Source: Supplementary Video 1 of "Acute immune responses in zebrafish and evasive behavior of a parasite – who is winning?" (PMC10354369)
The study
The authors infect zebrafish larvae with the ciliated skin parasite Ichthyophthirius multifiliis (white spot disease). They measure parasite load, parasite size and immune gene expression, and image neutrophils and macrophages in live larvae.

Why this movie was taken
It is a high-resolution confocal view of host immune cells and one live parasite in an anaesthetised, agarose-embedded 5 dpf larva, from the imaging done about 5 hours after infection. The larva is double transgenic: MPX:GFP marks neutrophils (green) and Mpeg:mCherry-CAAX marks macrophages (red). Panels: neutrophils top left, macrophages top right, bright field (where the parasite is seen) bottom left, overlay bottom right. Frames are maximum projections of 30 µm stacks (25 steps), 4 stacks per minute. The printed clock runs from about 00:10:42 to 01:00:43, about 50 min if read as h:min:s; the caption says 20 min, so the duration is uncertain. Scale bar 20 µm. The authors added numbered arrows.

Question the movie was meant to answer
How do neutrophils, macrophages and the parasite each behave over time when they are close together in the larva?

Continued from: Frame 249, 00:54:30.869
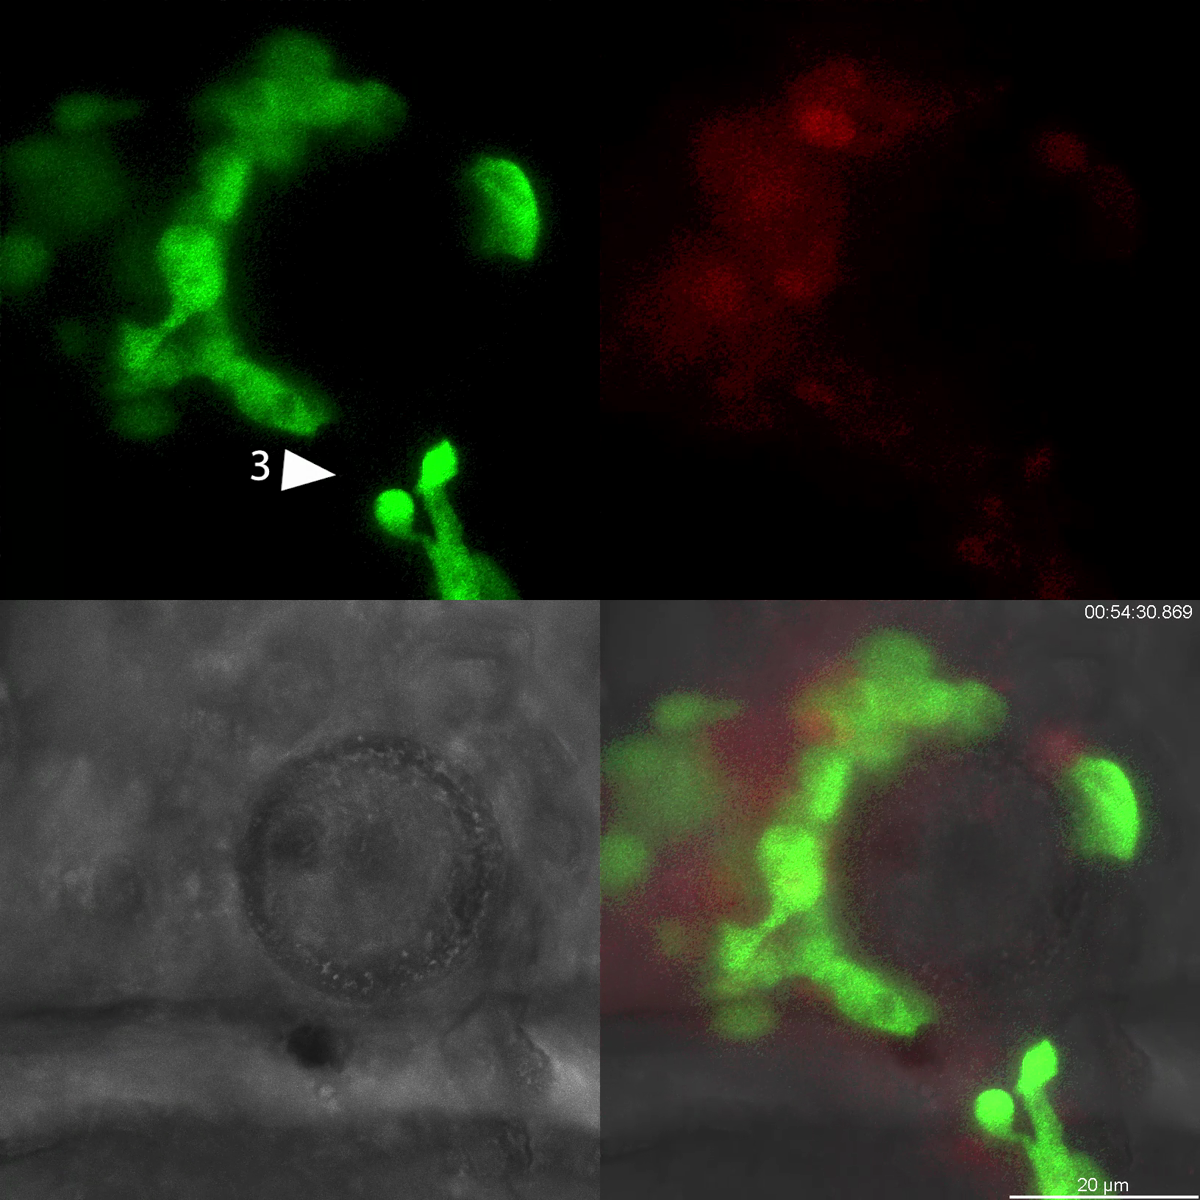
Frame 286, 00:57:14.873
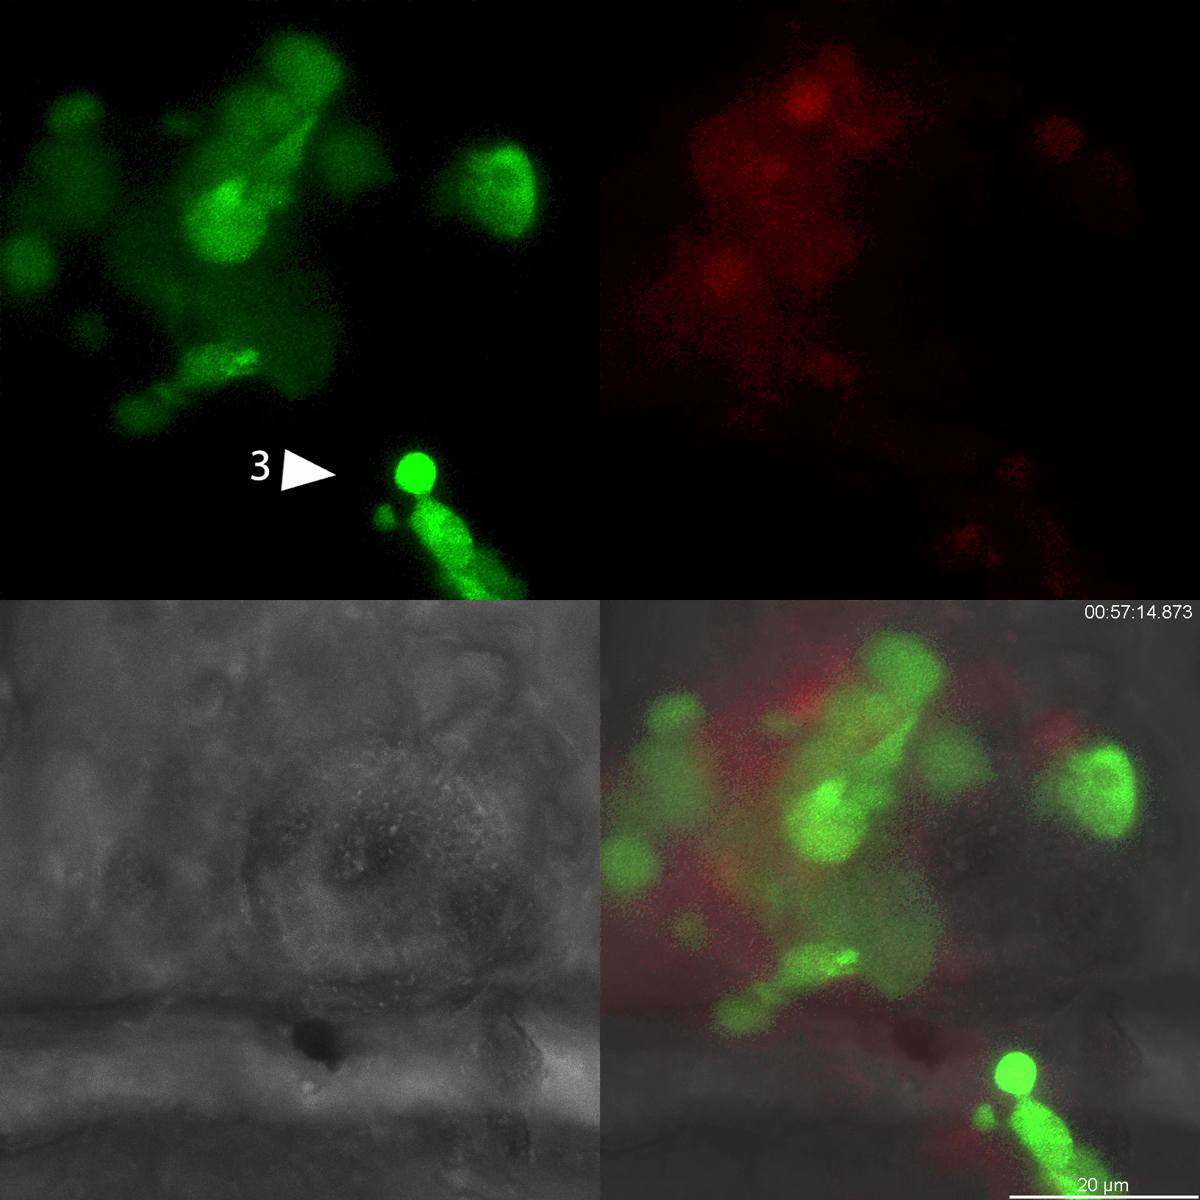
The reaching neutrophil repeats its failed advance: its second front also rounds up instead of pulling the cell forward. The bright MPX:GFP tip enlarges for about 45 seconds, then becomes a smooth ball about 4 µm wide on a narrow neck. The first ball shrinks to about 2.5 µm and dims but stays nearby, fitting continued drainage through its tether. Losing actin-driven push while contraction pressurises the tip could explain both balls; shedding is possible but not seen.

The crowd's arm withdraws as a broad, dim neutrophil sheet appears over the parasite's lower near side. The bright border neutrophil thickens its outward process, draws it in, then shifts about 6 µm toward the upper group behind a new spike, so it has reversed polarity. The far-side cell rounds up but stays put.

Mpeg:mCherry macrophages remain largely in place. The parasite's edge blurs as its surface granules sharpen around a dark central patch. The host pigment beside it keeps its focus, so the parasite itself has probably tilted or shifted in depth, which may give the sheet room to spread. Its granules still rearrange between stacks, and no rupture is visible.

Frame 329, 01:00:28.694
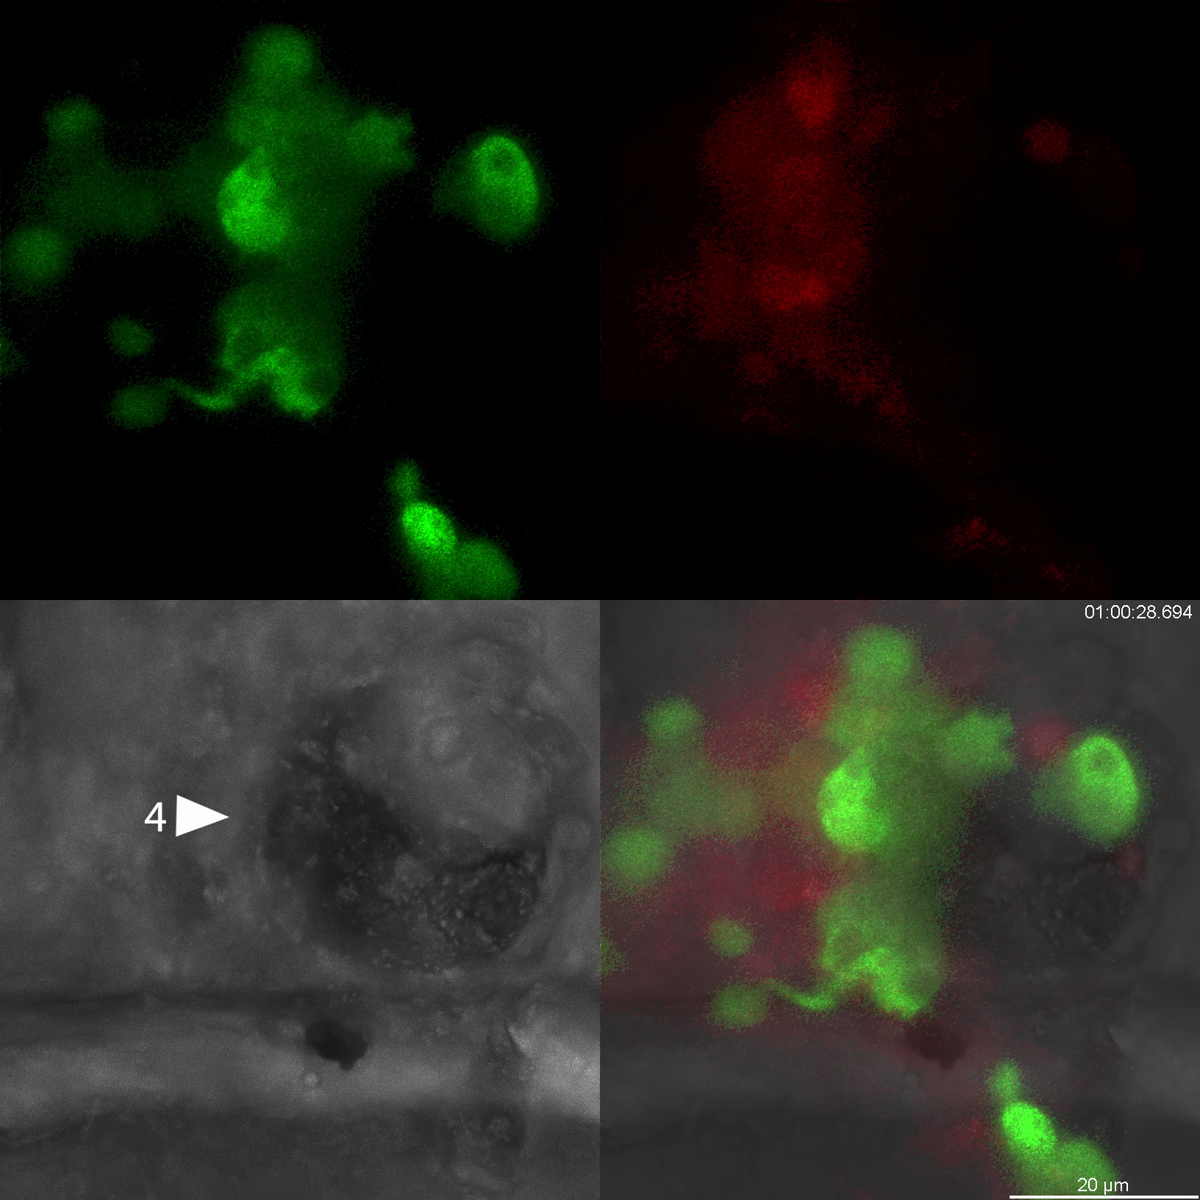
The parasite stops moving. Its granules had rearranged between every pair of stacks, but from about 59:00 they slow, and by 01:00:13 the same pattern repeats from stack to stack, so turning and any internal streaming have largely halted. Just before, between about 57:30 and 58:30, it changes from a blurred disc to a dark granular crescent around a smooth, pale area. Host pigment nearby keeps its focus through that change, so refocusing is not the main cause. The pale area is probably host cells rather than a vacuole or nucleus: an Mpeg:mCherry fragment coincides with a bright round body in it, and one lobe follows the far-side neutrophil's outline. These cells may be indenting the parasite or lying over it as it tilts. A small Mpeg:mCherry spot also appears at the parasite's far edge within 15 seconds and stays, possibly macrophage material or parasite autofluorescence. I see no rupture, and arrest alone does not show death.

The reaching neutrophil reabsorbs its failed front. Its MPX:GFP ball shrinks from about 4 µm to a dim nub while still attached, the smaller ball disappears, and the cell rounds up, favouring drainage over shedding.

A dim neutrophil sheet joins the upper and lower groups over the near side, its lower margin folding and trailing a thin tail. Above, a process advances a few micrometres toward the stationary far-side cell. Macrophages stay largely in place.

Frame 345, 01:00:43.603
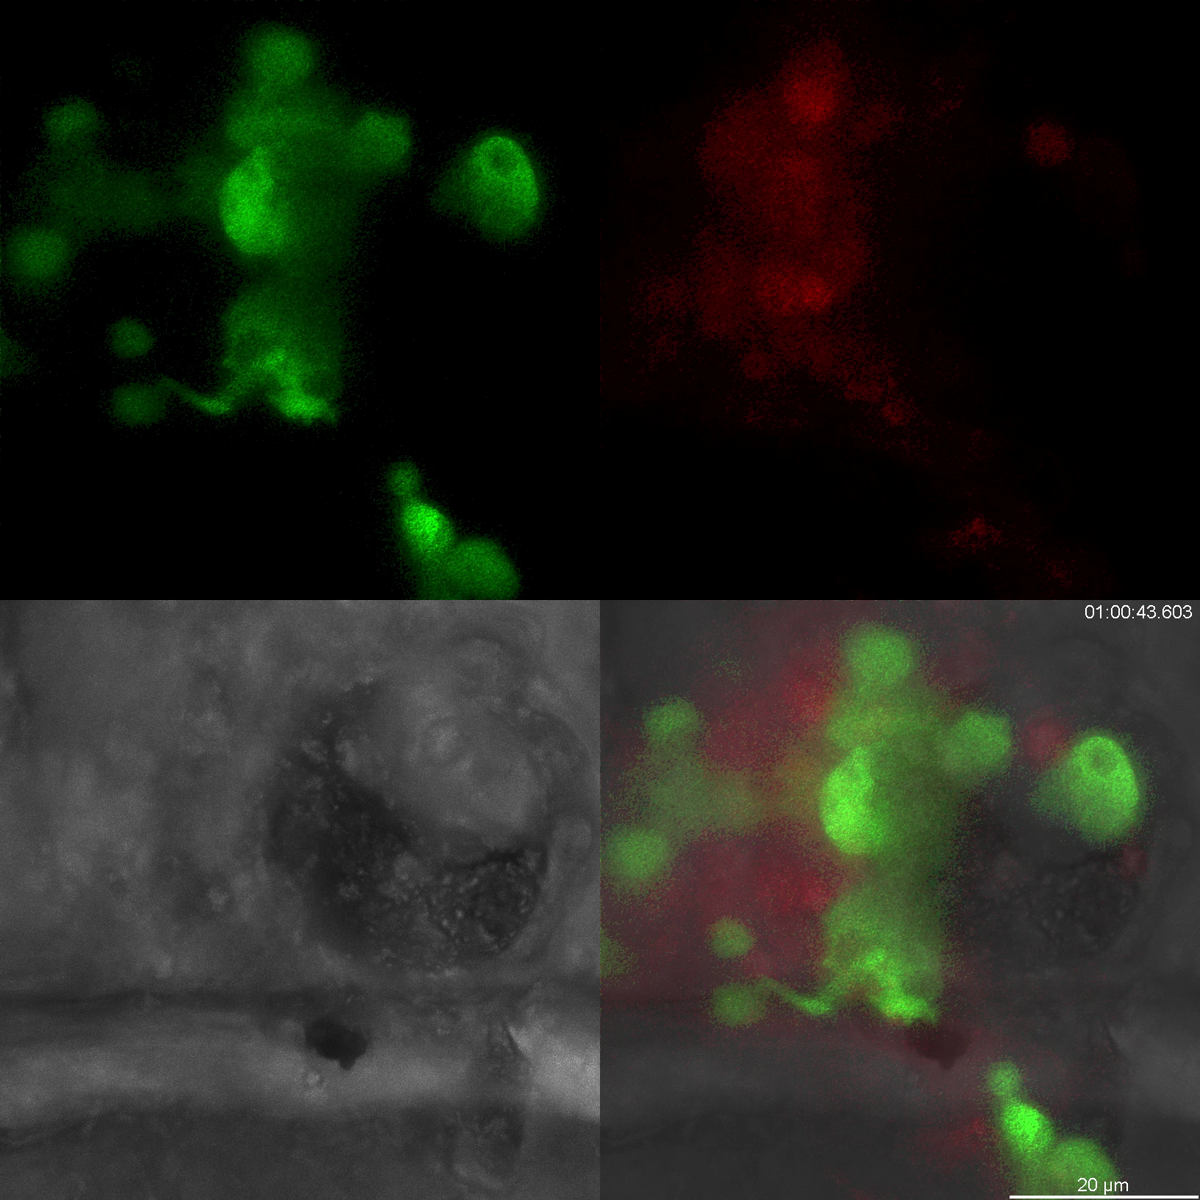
The neutrophils keep remodelling their edges even over these last 15 seconds, while the parasite and macrophages scarcely change. The MPX:GFP process pointing toward the far-side cell swaps its ragged edge for a smooth, rounded one without advancing, as expected if its actin ruffles collapse. The sheet's folded lower margin flattens and pushes out a small tip, while its thin tail persists. The reaching neutrophil's nub is rounder on a narrow neck, so drainage has not finished and pinching off remains possible. The far-side cell stays in place with its ring-edged pocket, perhaps a vacuole.

The parasite's granules now keep their places from one stack to the next as faithfully as the host tissue around them, so its motion has stopped, at least for now. The dark crescent and the small Mpeg:mCherry spot at its edge also persist. This does not show death or injury, because a live parasite might pause. Overall, neutrophils probe, retract and occasionally cross the parasite, Mpeg:mCherry macrophages reshape slowly beside it, and the parasite ends the movie motionless but without visible rupture.

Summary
Neutrophils and macrophages, the larva's innate phagocytes, gather beside a parasite too large for either to swallow. At 10:42, MPX:GFP neutrophils and Mpeg:mCherry macrophages already occupied one flank. Over minutes, neutrophils crawled, spread sheets over the parasite in projection and retracted, probably by actin-driven protrusion and myosin-driven contraction. One wrapped the lower margin by 20:24, then pulled back. A bright structure below the parasite reached 20 µm at 32:06 and vanished within 15 seconds near 35:00, by lysis or recoil. A GFP rim appeared around the parasite at 32:51, rose most steeply as that structure vanished, held until about 37 minutes and was almost gone by 44. By 46:47, one neutrophil had crossed to the far side, where it remained. Another reached up from below, touched the crowd's arm in projection at 52:01, then lost contact and rounded up its fronts. Macrophages reshaped slowly. The parasite's granules rearranged between stacks until about 59:00, then slowed and became nearly fixed, shortly after a dark crescent appeared. It showed no rupture.

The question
The movie answers this partly. It clearly shows two host-cell tempos: neutrophils remodel within 15–60 seconds and sometimes travel, whereas macrophages stay on one flank and change shape over minutes (compare 10:42, 27:07, 32:06 and 52:01). One neutrophil crosses the parasite between 41:19 and 46:47 and remains on its far side at 52:01 and 01:00:43. The parasite stays in place, and for most of the movie its granules lose their arrangement within 15 seconds, consistent with rotation too fast to follow here; by 01:00:13 they are almost still. The movie skips 37:49–40:33. Projection cannot prove contact, bleed-through obscures thin macrophage processes, and one parasite without an uninfected control cannot show cause, killing or typical behaviour.

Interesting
MPX:GFP outlined the parasite without a visible neutrophil there (about 33–43 min). Neutrophils may leak or shed contents into its pocket; a very thin sheet is possible. I am confident in the rim, less in its source. Single optical sections with a membrane reporter, a DNA dye and a histone label would separate sheet, lysis and extracellular traps.

The parasite became motionless at the end (from about 59:00), with host cells apparently indenting or overlying it. I am confident that motion stopped, because nearby host pigment stayed in focus through the change of shape. Why it stopped is a guess: injury, pressure from host cells, or a natural pause. Longer, faster imaging with a viability dye, and parasites without neutrophils nearby, would tell these apart.

The reaching neutrophil's two fronts became tethered balls that shrank (52:46–01:00:28). Failed protrusions probably drained back into the cell. I am fairly confident in the shape change, but shedding remains possible for the smaller ball. Actin, myosin and membrane reporters, with myosin inhibition, would test this.

Neutrophils stayed mostly on one flank, with only one clear crossing. Local damage, a tissue barrier or neutrophil signalling such as LTB4 could hold them there; the cause is a guess. Imaging many parasites, labelling the epithelium and blocking LTB4 would help.

